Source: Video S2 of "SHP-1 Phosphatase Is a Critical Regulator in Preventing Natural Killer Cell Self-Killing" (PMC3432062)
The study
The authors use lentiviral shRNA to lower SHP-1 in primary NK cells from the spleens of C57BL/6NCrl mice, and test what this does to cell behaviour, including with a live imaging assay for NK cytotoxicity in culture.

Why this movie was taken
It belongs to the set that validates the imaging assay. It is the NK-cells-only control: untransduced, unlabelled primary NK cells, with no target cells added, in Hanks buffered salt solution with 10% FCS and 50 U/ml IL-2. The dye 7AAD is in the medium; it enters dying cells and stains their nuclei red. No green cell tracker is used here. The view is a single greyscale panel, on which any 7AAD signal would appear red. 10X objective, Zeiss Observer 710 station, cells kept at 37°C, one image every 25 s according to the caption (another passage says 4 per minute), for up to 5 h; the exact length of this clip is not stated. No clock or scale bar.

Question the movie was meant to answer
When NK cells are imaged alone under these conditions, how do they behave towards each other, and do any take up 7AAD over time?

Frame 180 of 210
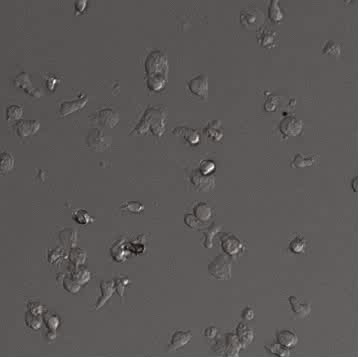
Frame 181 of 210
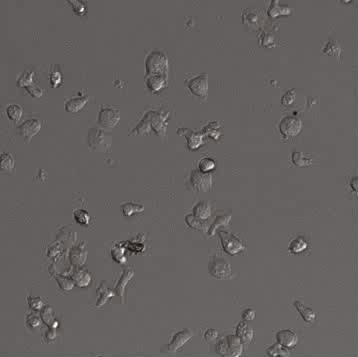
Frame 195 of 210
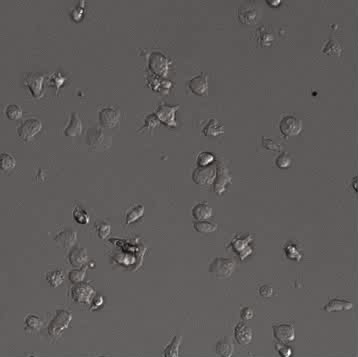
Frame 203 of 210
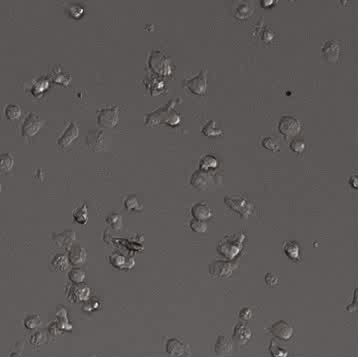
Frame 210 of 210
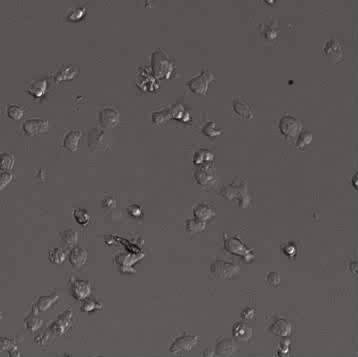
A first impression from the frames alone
The long-tolerated companion breaks into a bead rosette just after the large cell changes shape. Seen: the two cells stay in contact with smooth outlines from about frame 42 to 186. By frame 192 the large cell has changed from an elongated oval to a rounder body. The companion is lumpy by frame 195, while a cell from below reaches up to it, and is a rosette of beads by frame 204-210. The large cell stays intact. Known: lytic granule attack can cause blebbing well before the membrane becomes permeable. Inference: a very late switch from tolerance to injury, an attack by the third cell, or coincidental spontaneous apoptosis. The order (large cell reshapes, third cell arrives, companion breaks up) is unexplained and is the closest thing here to NK-NK killing.

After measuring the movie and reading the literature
One control NK cell breaks into beads late
In a control film of natural killer cells alone, one cell that had rested against a larger neighbour for most of the film broke into a cluster of beads near the end; another cell did the same with nothing touching it, so ordinary cell death is the likeliest but unproven cause.

What cannot be tested comes first. Whether this cell died, and who if anyone hurt it, cannot be settled from the file: no usable red signal, no caspase or degranulation marker, and the clip ends. A rate of breakup in contact against alone was not measured.

What is seen, in one pair: a small NK cell sits smooth against a larger one from about frame 17. Until 182 one contour encloses both. From 183 the large cell brightens at its right edge, gathers in, and by 190-191 two round bodies abut. At 192 the tip of a third cell reaches the companion. The companion is slightly uneven at 191-192, lumpy at 193 and a bead rosette until the last frame. Sharpness-normalised texture supports the order but more weakly than the eye: the large cell passes its past range intermittently at 184-192, the companion only from 198, ending at z 5.4. Fixed boxes also catch bits of the third cell. A brightness step at 180/181 comes just before; no time gap was found there.

Does the order mean attack? Of three conversions watched inside the field, one happened with nothing touching the cell (upper right, 117-121) and two in contact. A fourth cell came in from the edge alone and already lumpy. Contact at the moment of breakup is therefore not needed. But the lone cell had been beside another roughly 16-20 frames earlier, so a delayed hit is not excluded, and three cells give no rate. A spiky cell at 52-55 recovered, so shape alone can mislead. Beaded cells hold up in consecutive frames in the mock and knockdown movies.

I put spontaneous apoptosis-like blebbing at about 55%, attack by either neighbour at about 30%, reversible blebbing at about 12%. Apoptosis is inferred from shape and from the paper's 13.6% background in mock cells.

For readers of the control: the posted movie looks like DIC only, and in Fig. S2A at 01:55:24 the lone rosette, about 32 frames old, lies in a blank 7AAD panel. At my estimate of 47 s per frame that is about 25 minutes, from one cell and one still. The authors' 'no killing' is thus a statement about dye entry, and early apoptosis could escape it. They do not mention beaded cells.

Blebbing and breakup of apoptotic leukocytes is well documented, and blebbing then lysis is a standard sign of NK-induced death. What is left is one unexplained order of events: a sound observation of probably ordinary biology.

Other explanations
1. Delayed attack by the large cell, about 15%. For: it rounds and pulls back 8-10 frames earlier by eye. Against: about 170 frames of contact without visible harm; its change may be a response to the companion; no degranulation readout.
2. Hit by the third cell, about 15%. For: its tip arrives at 192 and it returns at 198-201 and 207. Against: first unevenness is at 191-192, leaving almost no delay; repeat visits equally fit probing of a dying cell. Earlier touches by other cells (for example a small round cell at about 60) were harmless.
3. Reversible ruffling or other non-lethal blebbing, about 12%. For: another cell recovered, and the clip ends on this one. Against: lumps last at least 17 frames and grow to the end.
4. Focus, illumination or compression artefact, about 3%. Against: visible frame by frame, normalised z up to 5.4, nearby cells stay smooth.

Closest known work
Nearest opened: PMC4490561, DIC time-lapse of blebbing and breakup of apoptotic monocytes and T cells, including spontaneous apoptosis of primary monocytes. Same: an isolated leukocyte breaks into blebs or beads. Differs: not NK cells, higher resolution.
PMC3432062 (source, opened): background apoptosis in control NK cells by flow cytometry and 7AAD-scored self-killing after SHP-1 knockdown; does not describe beaded cells without 7AAD in this control.
PMC5216932 (opened): primary human NK cells kill adherent cancer cells by granule and slow Fas ligand routes after transient, often multiple contacts; death scored by blebbing then lysis. Differs: tumour targets.
PMC4820656 (opened): microwell NK killing with spontaneous target death of a few percent counted as background. Differs: no NK-NK death.
PMC7904868, PMC8234557 (abstracts only): antibody-driven NK fratricide.
Left as new: only the particular order in one pair. No paper on late killing between unmodified mouse NK cells appeared in six searches, which is a limited search.

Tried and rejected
- LoG blob counts did not separate smooth from beaded (14-23 before, 18-27 after).
- Raw texture z was inflated by rising sharpness and brightness; normalising moved the companion's clear excess from 193 to 198 and weakened the large cell's.
- Waist width and mask area were noisy.
- A time gap at 180/181 was tested by frame correlation and not supported.
- 7AAD scoring in this movie: no usable red signal.
- The S5 crop followed passing cells, and the S6 crop at 120-166 caught one rosette in a single frame.
- Earlier claims narrowed: the lone cell is contact-free at breakup, not in its whole history; S5 is not counted as a repeat; beading confined to the second half is only what was noticed, not a survey.

